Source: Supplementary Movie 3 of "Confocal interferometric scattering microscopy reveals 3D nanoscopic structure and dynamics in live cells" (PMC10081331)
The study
The authors adapt a commercial confocal laser scanning microscope to record laser light (445 nm) scattered by cell structures as it interferes with light reflected from the cover glass. They apply this label-free method to several structures in live cultured cells, often alongside fluorescence.

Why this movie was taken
It belongs to the part on the endoplasmic reticulum (ER), here an ER sheet. A live COS-7 cell (monkey kidney line) transfected with ER-EGFP was imaged at 37 °C, at 1 frame per second, in a single plane with the focus actively held. ER fluorescence was recorded at the same time, but the frames seen here are a single grey panel, taken to be the background-corrected C-iSCAT channel. Grey level is interferometric contrast, not a specific label: any scattering structure can appear, and whether it looks bright or dark depends on its height as well as on how strongly it scatters. Nothing in the frames marks the sheet. No clock is printed. Scale bar 5 µm.

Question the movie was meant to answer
Does the contrast of the ER sheet change over time, and if so where and how?

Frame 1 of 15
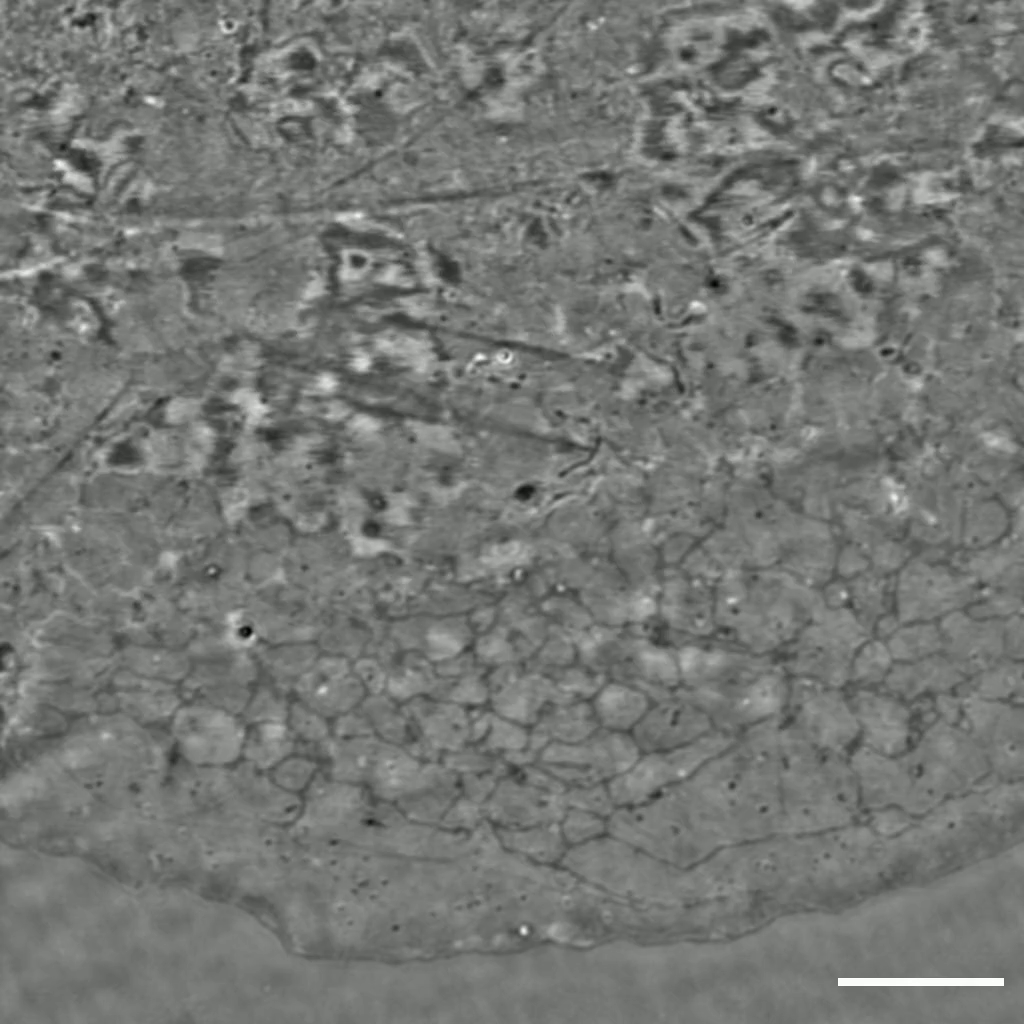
The lower part of this COS-7 cell is a thin lamella, where the endoplasmic reticulum spreads as a polygonal web: fine dark threads meet at three-way junctions and thin out before the cell edge. The threads look like ER tubules, although this channel is not ER-specific. In other work, reticulons curve these tubules and atlastins fuse them at junctions, while ER sheets are flat cisternae about 50 nm thick, held open by spacers such as CLIMP-63, and lie mostly deeper in the cell. The straight lines crossing the interior are probably actin stress fibres, and the dots are probably vesicles or other small organelles.

The experiment asks whether a sheet's contrast changes over seconds. At 445 nm, a height change of roughly 80 nm can flip a membrane between bright and dark, so nanometre-scale undulation should show up as flicker even if the sheet stays in place.

Toward the cell interior, the tubular web gives way to irregular bright and dark patches, the likeliest site of the sheet. Here membranes probably lie at several heights, but gaps between the cell and the glass, or other organelles, could contribute. Ragged, line-wise patch borders hint at motion during the scan; one frame cannot establish that.

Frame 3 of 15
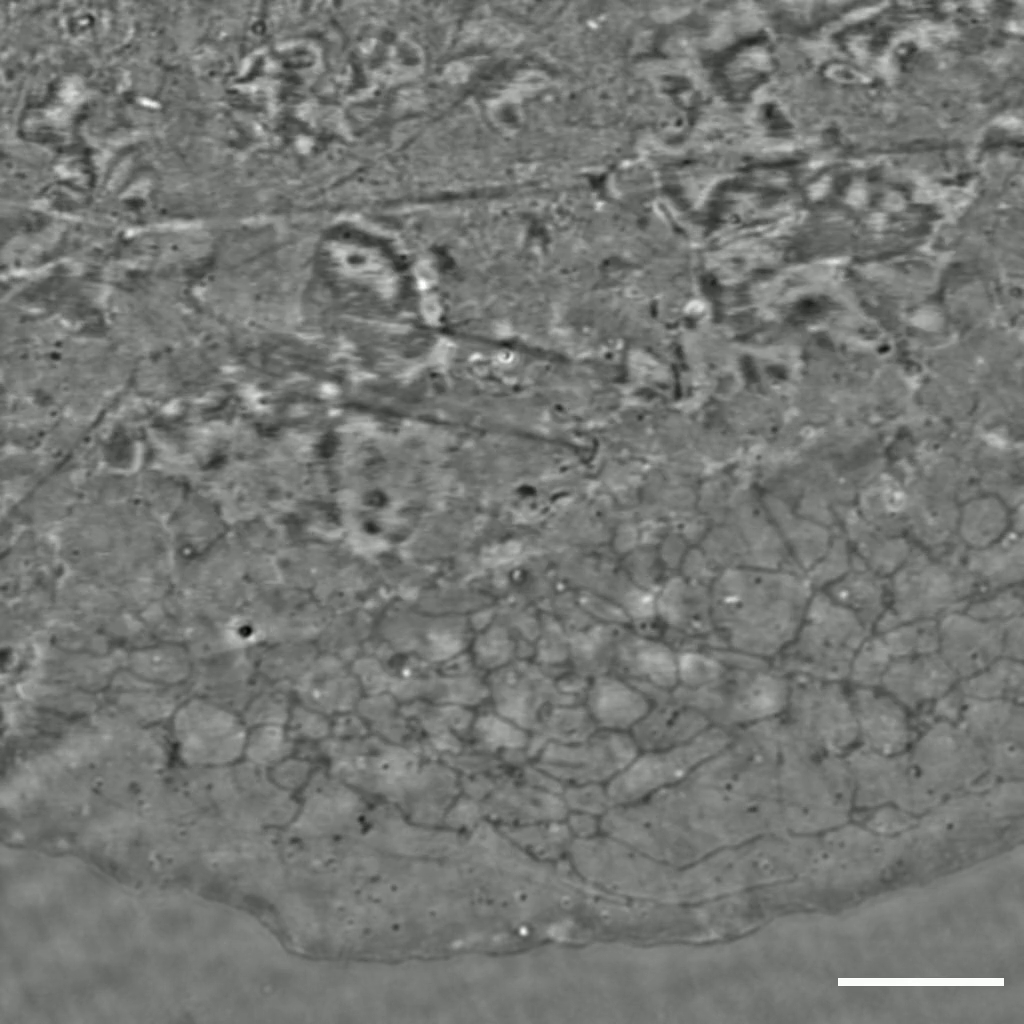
The membranes in the cell interior are shifting within a second or less: bright and dark patches change outline, and some reverse contrast, at each one-second step. The changes follow no steady direction and stay largely within the same territories. The stress fibres, many dots and the cell edge hold nearly still, so stage or focus drift is an unlikely cause. This supports the earlier suspicion that the ragged patch borders come from motion during the scan.

The likeliest cause is height undulation of tens of nanometres, driven by thermal agitation plus motor and cytoskeletal forces. An ER sheet could do this, but so could the basal plasma membrane where it is not held to the glass, and this channel cannot separate them.

The peripheral tubules change more slowly. Most polygons persist, while a few at the web's inner border shift their threads, and one large polygon is now more completely outlined, by tubule movement or by tubules coming into better contrast.

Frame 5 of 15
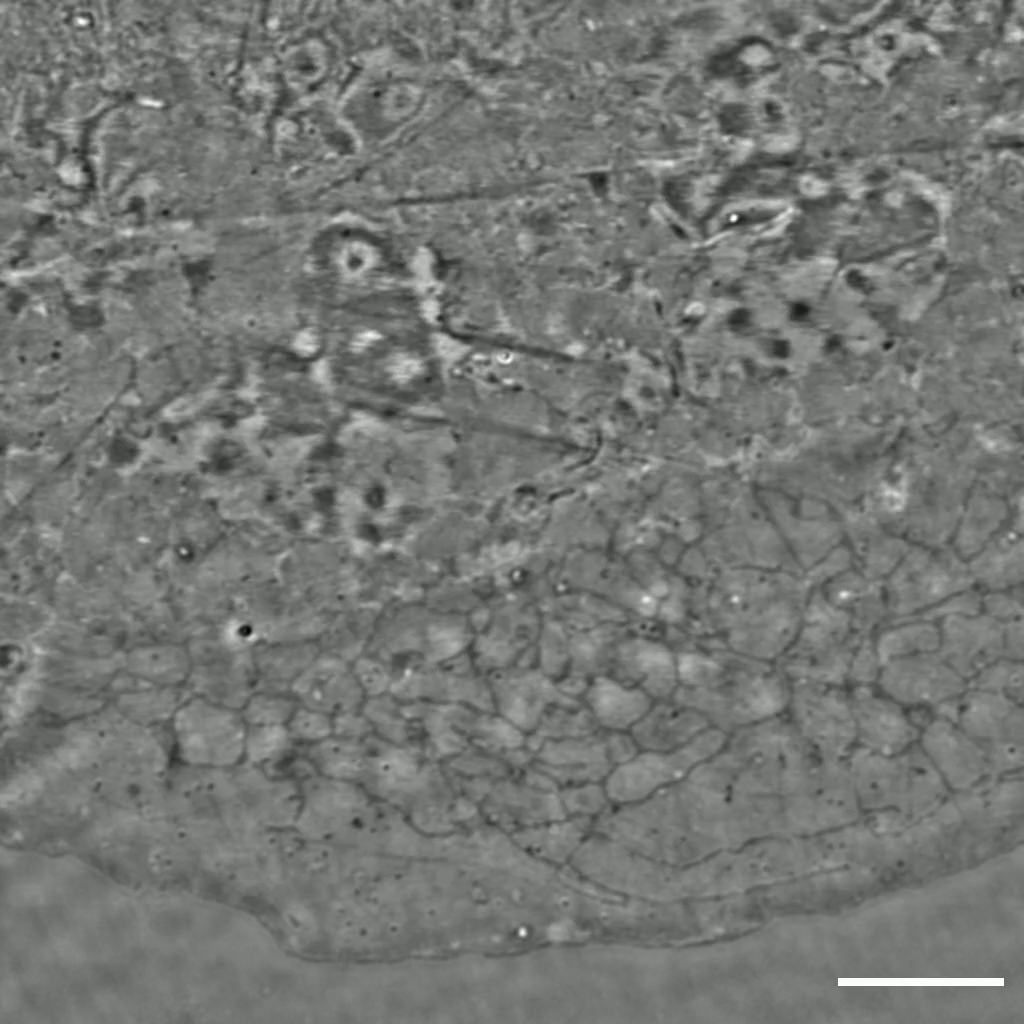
The interior membranes keep undulating without settling: patches redraw at each one-second step, yet the active territories largely persist. Between two stress fibres, a bright patch that had spread raggedly tightens again into a rounder bull's-eye like the one at the start, while its dark core keeps its place throughout. Such rings would fit a membrane curved toward or away from the glass, with neighbouring bright and dark bands roughly 80 nm apart in height, although an organelle above it could also contribute. Elsewhere, ragged patches give way to rounded dark spots, probably local bumps or dips; holes in an ER sheet are possible but unproven. The bull's-eye's territory ends at the long stress fibre, but farther along that fibre membrane flickers on both sides and least beside the fibre itself. Actin may steady the membrane next to it without setting every border.

The peripheral ER is remodelling more selectively. At the web's outer rim, a polygon about 1.3 µm wide collapses within a second into a narrow slit with a dark knot, as if its tubules slid together. The large polygon keeps its upper border while one side loses continuity, and a rounded polygon deeper in the web becomes open and angular; many others persist. Vertical movement could also hide a thread.

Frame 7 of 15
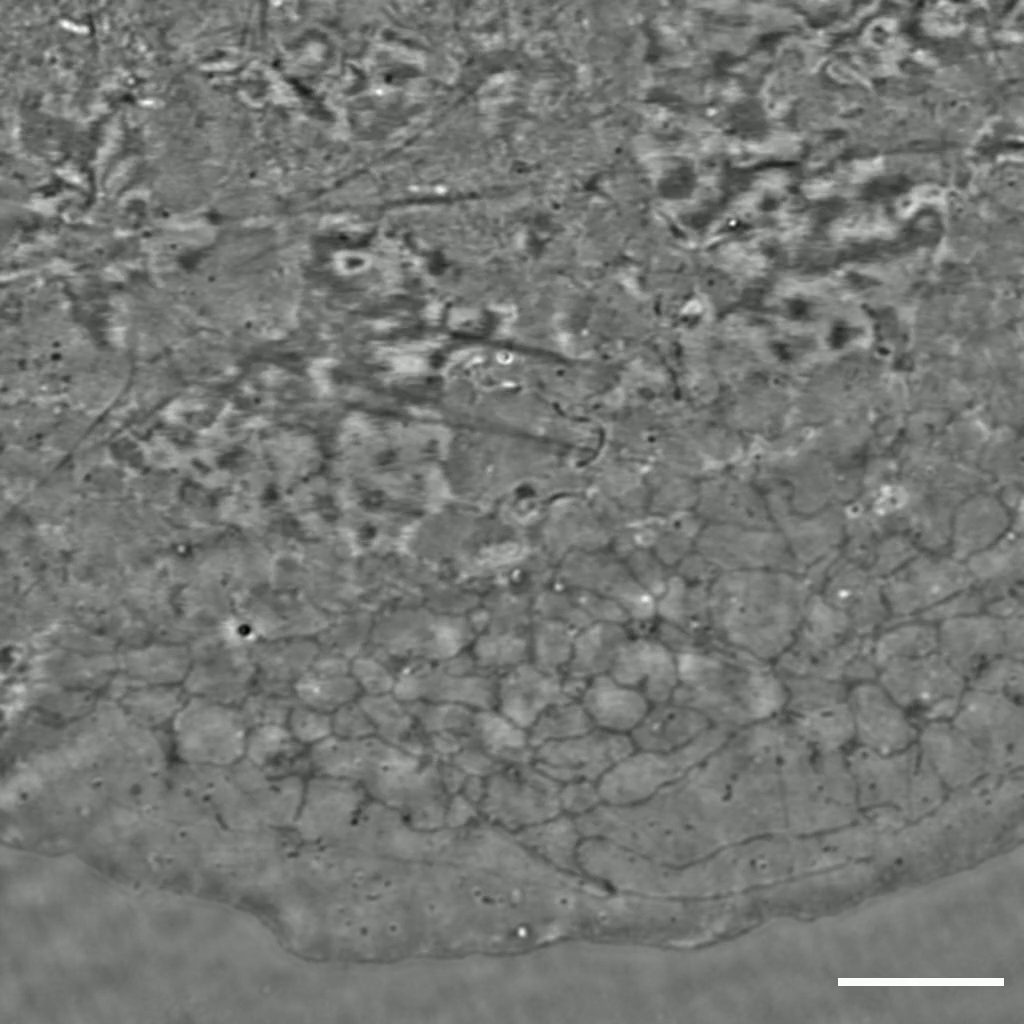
The interior membranes keep undulating around a persistent arrangement. The dark-cored ring between the stress fibres stays in place over these two seconds, but its bright rim flattens and its core elongates. The territory on the far side of the fibres trades rounded patches for fine streaks along the scan lines, so some membrane there probably moves faster than one frame can capture. The dark spots below are partly redrawn too, which fits transient bumps or dips better than stable holes in an ER sheet. A smooth area beside the ring stays comparatively quiet, so the motion is regional, perhaps because membrane there is held closer to the glass.

In the peripheral ER, several angular meshes become rounder and more completely outlined. Near the cell edge, a thread now curves back in a hairpin toward its neighbour. Tubules may be sliding, extending or fusing, but the recovery of open outlines could also reflect threads returning to a height with better contrast.

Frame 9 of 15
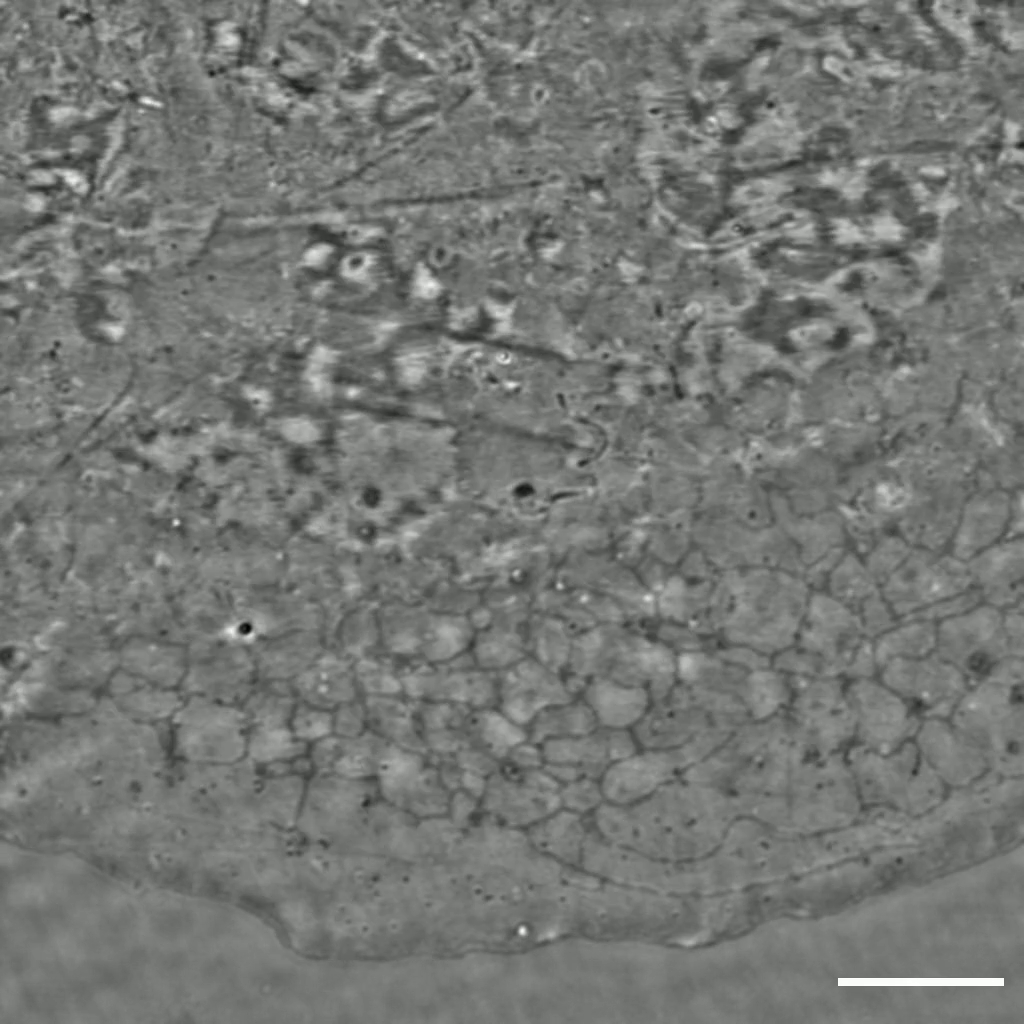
The interior membranes keep undulating, but some features outlast the flicker. The bull's-eye's rim spreads into a ragged band joined to its neighbour, then closes into a rounder ring by the current frame, while its dark core stays put; the curved membrane, or whatever shapes it, recovers within about a second. Beyond it, toward the other large active territory, separate dark spots give way to a broad dark patch around a bright core, consistent with a wider bump or dip.

Below the lower stress fibre, a straight-sided bright plateau loses much of its mottling yet keeps its border, perhaps where actin or adhesions limit the membrane. Two round dark spots about 1 µm apart have stayed there since the start; one sharpens and the other gains a bright centre. My view of these spots as transient was too general: these could be organelles or stable indentations.

Near the cell edge, the hairpin opens within a second and its thread again appears to meet the web, as it did before. In the next second the thread farther along bows into a hump about half a micrometre high, and its path lengthens by about an eighth. A motor, a passing organelle or slack released from the hairpin could cause this; tension alone would not lengthen it.

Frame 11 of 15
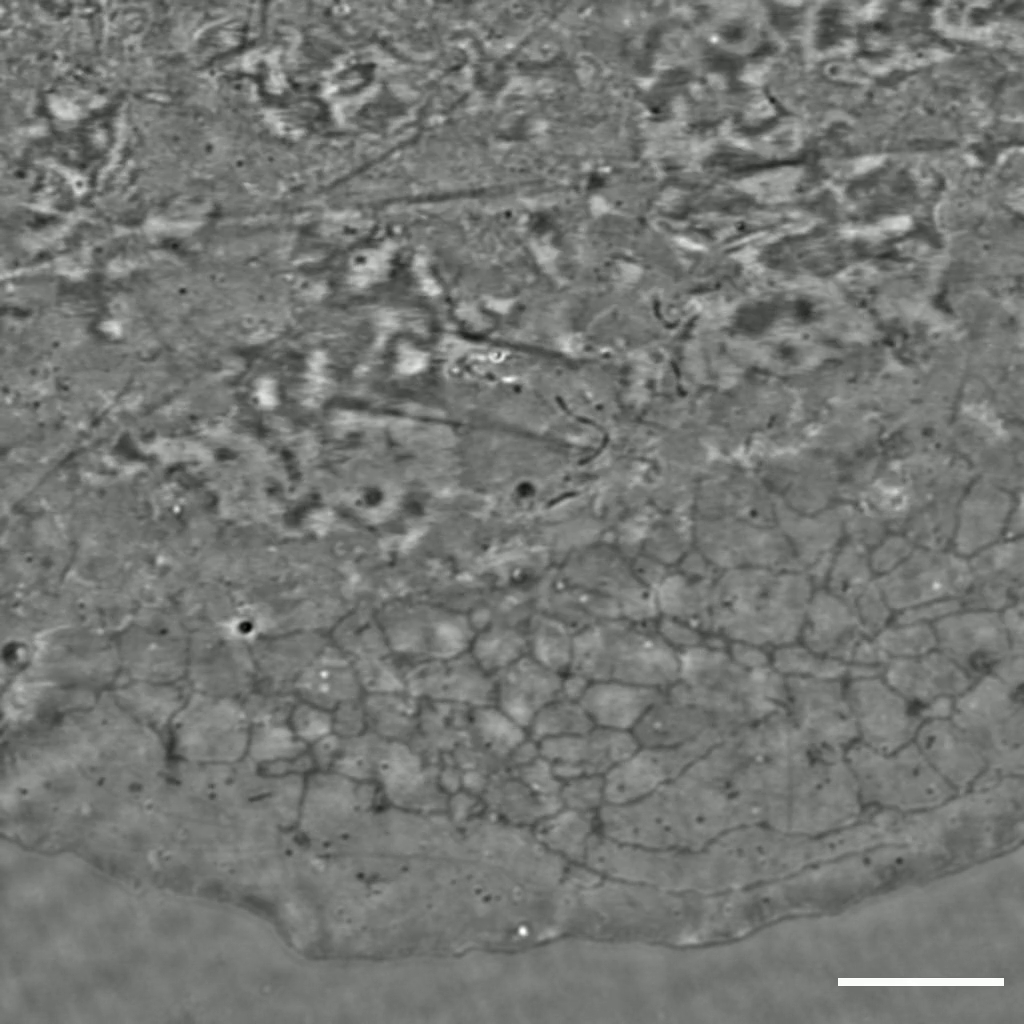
The interior membranes keep undulating, and their shapes differ in how long they last. The broad dark patch loses its bright core within a second, but its dark band stays in place and separates into two lobes, so part of that bump or dip outlives the detail around it. The bull's-eye loses its smooth rim but keeps a small dark core, which favours a stable object or local attachment under a moving membrane. The plateau keeps its border and sharper round spot, again suggesting local restraint, but its second round spot fades from view, so that one was not fixed.

Near the stress-fibre ends, short dark threads become longer, more continuous curves. They may be ER tubules or tubular endosomes, extending or moving into a height with better contrast.

At the periphery, the bowed thread relaxes over both one-second steps. Its hump drops and its trough rises by about a quarter of a micrometre each, and its path shortens by about a tenth, back to its length before the bow. A tubule under membrane tension would recoil this way once a pull ended, though motor or cytoskeletal pulling could contribute. Nearby, a straight tubule closes the gap to a short dangling thread toward the cell edge. Most other meshes change only modestly.

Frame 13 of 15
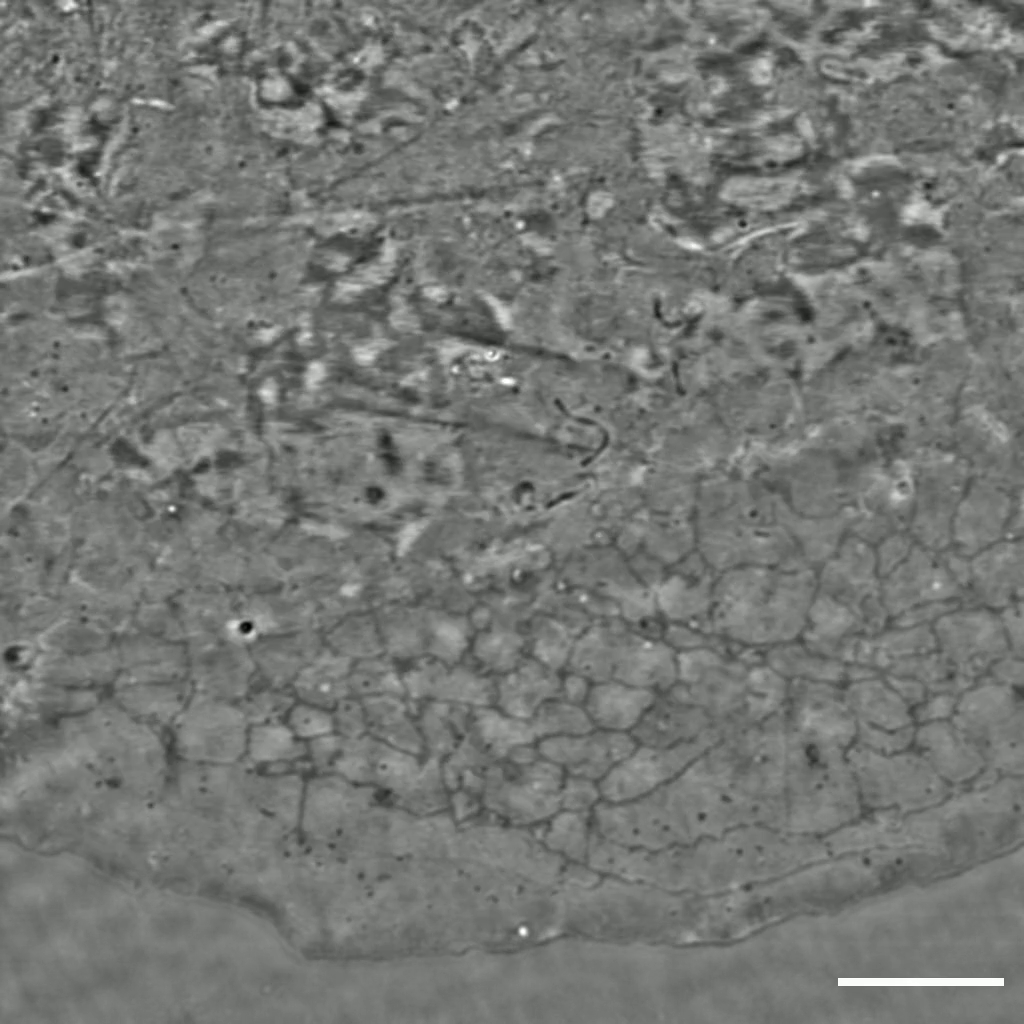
The interior membranes keep undulating, and over these two seconds the bull's-eye loses its identity: its small dark core disappears, leaving an irregular bright patch cut by streaks along the scan lines. That weakens my earlier case for a stable object there; a temporary membrane shape, or something that moved out of good contrast, fits as well. In the straight-sided plateau, the round dark spot persists and an elongated dark mark appears beside it and lasts into the current frame, so some features there outlive a single flicker.

Just beyond the plateau, another solid dark spot becomes a hook around a bright interior without leaving its place, as it did for several seconds early in the movie. A vesicle shifting back and forth slightly in height could do this, as could membrane deforming around it. The curved dark threads nearby keep their shapes, so they are probably anchored tubules or elongated endosomes rather than steadily extending ones.

In the peripheral ER, a large polygon rounds up and several inner meshes fade, through tubule sliding or height changes. The former hairpin thread gains short ripples and fades slightly while its overall bow narrows a little further. The recoil has therefore nearly run out, and shorter bends now dominate its shape.

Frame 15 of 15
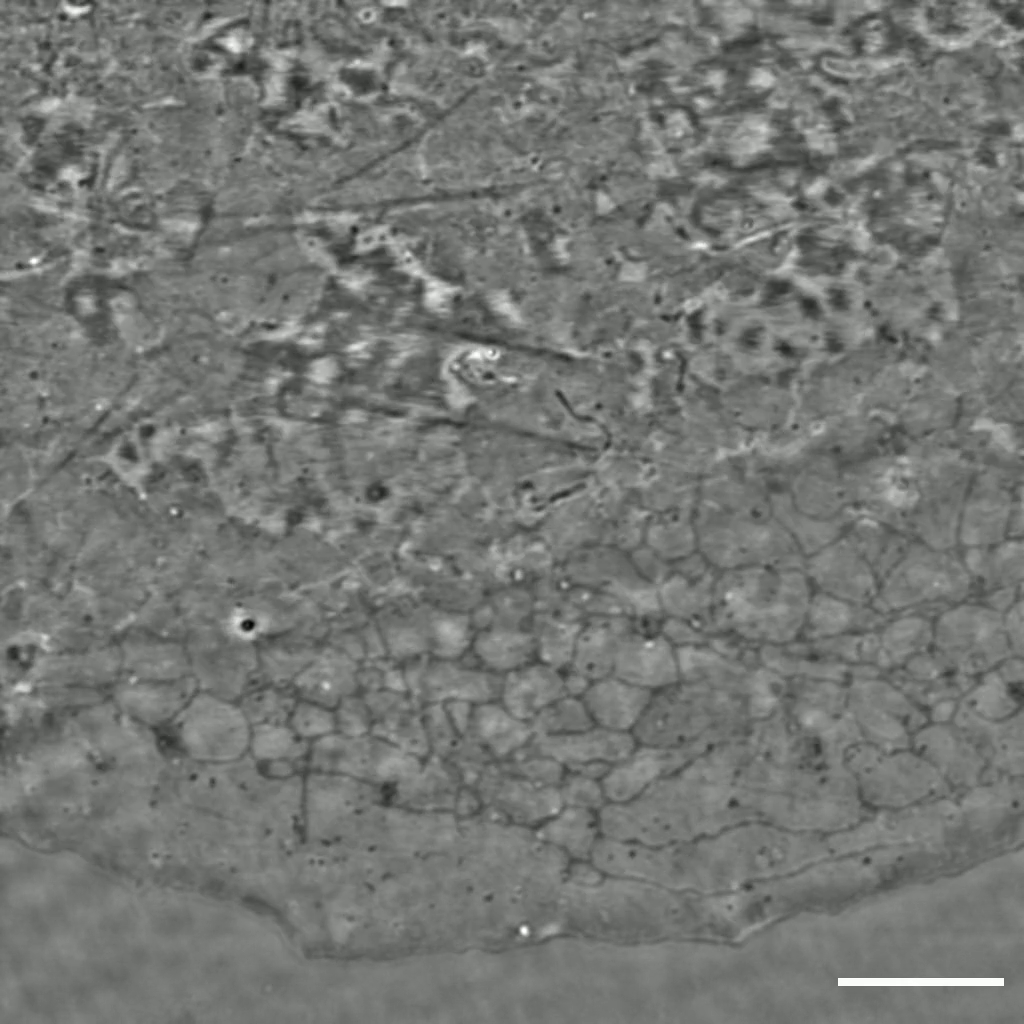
The interior membranes are still undulating at the end of the movie, without settling. Beyond the stress-fibre ends, a mottled bright territory breaks into about ten dark spots, roughly a micrometre apart, within the last second. So many appearing together suggests local bumps or dips; ER-sheet holes opening together seem less likely. The plateau's once-straight border becomes scalloped and less distinct, and its elongated dark mark is gone, so the proposed restraint is partial. Its round spot remains.

The curved dark threads persist for one second, then one loses its hooked end and another breaks up, so "anchored" was too strong; they may retract, bend or leave good contrast.

In the periphery, the former hairpin thread darkens again in place, so its fading was probably a height or contrast change. Other meshes round up or lose edges, but the web survives.

Contrast therefore changes over seconds, mainly within persistent interior territories, but this channel alone cannot assign those changes to an ER sheet.

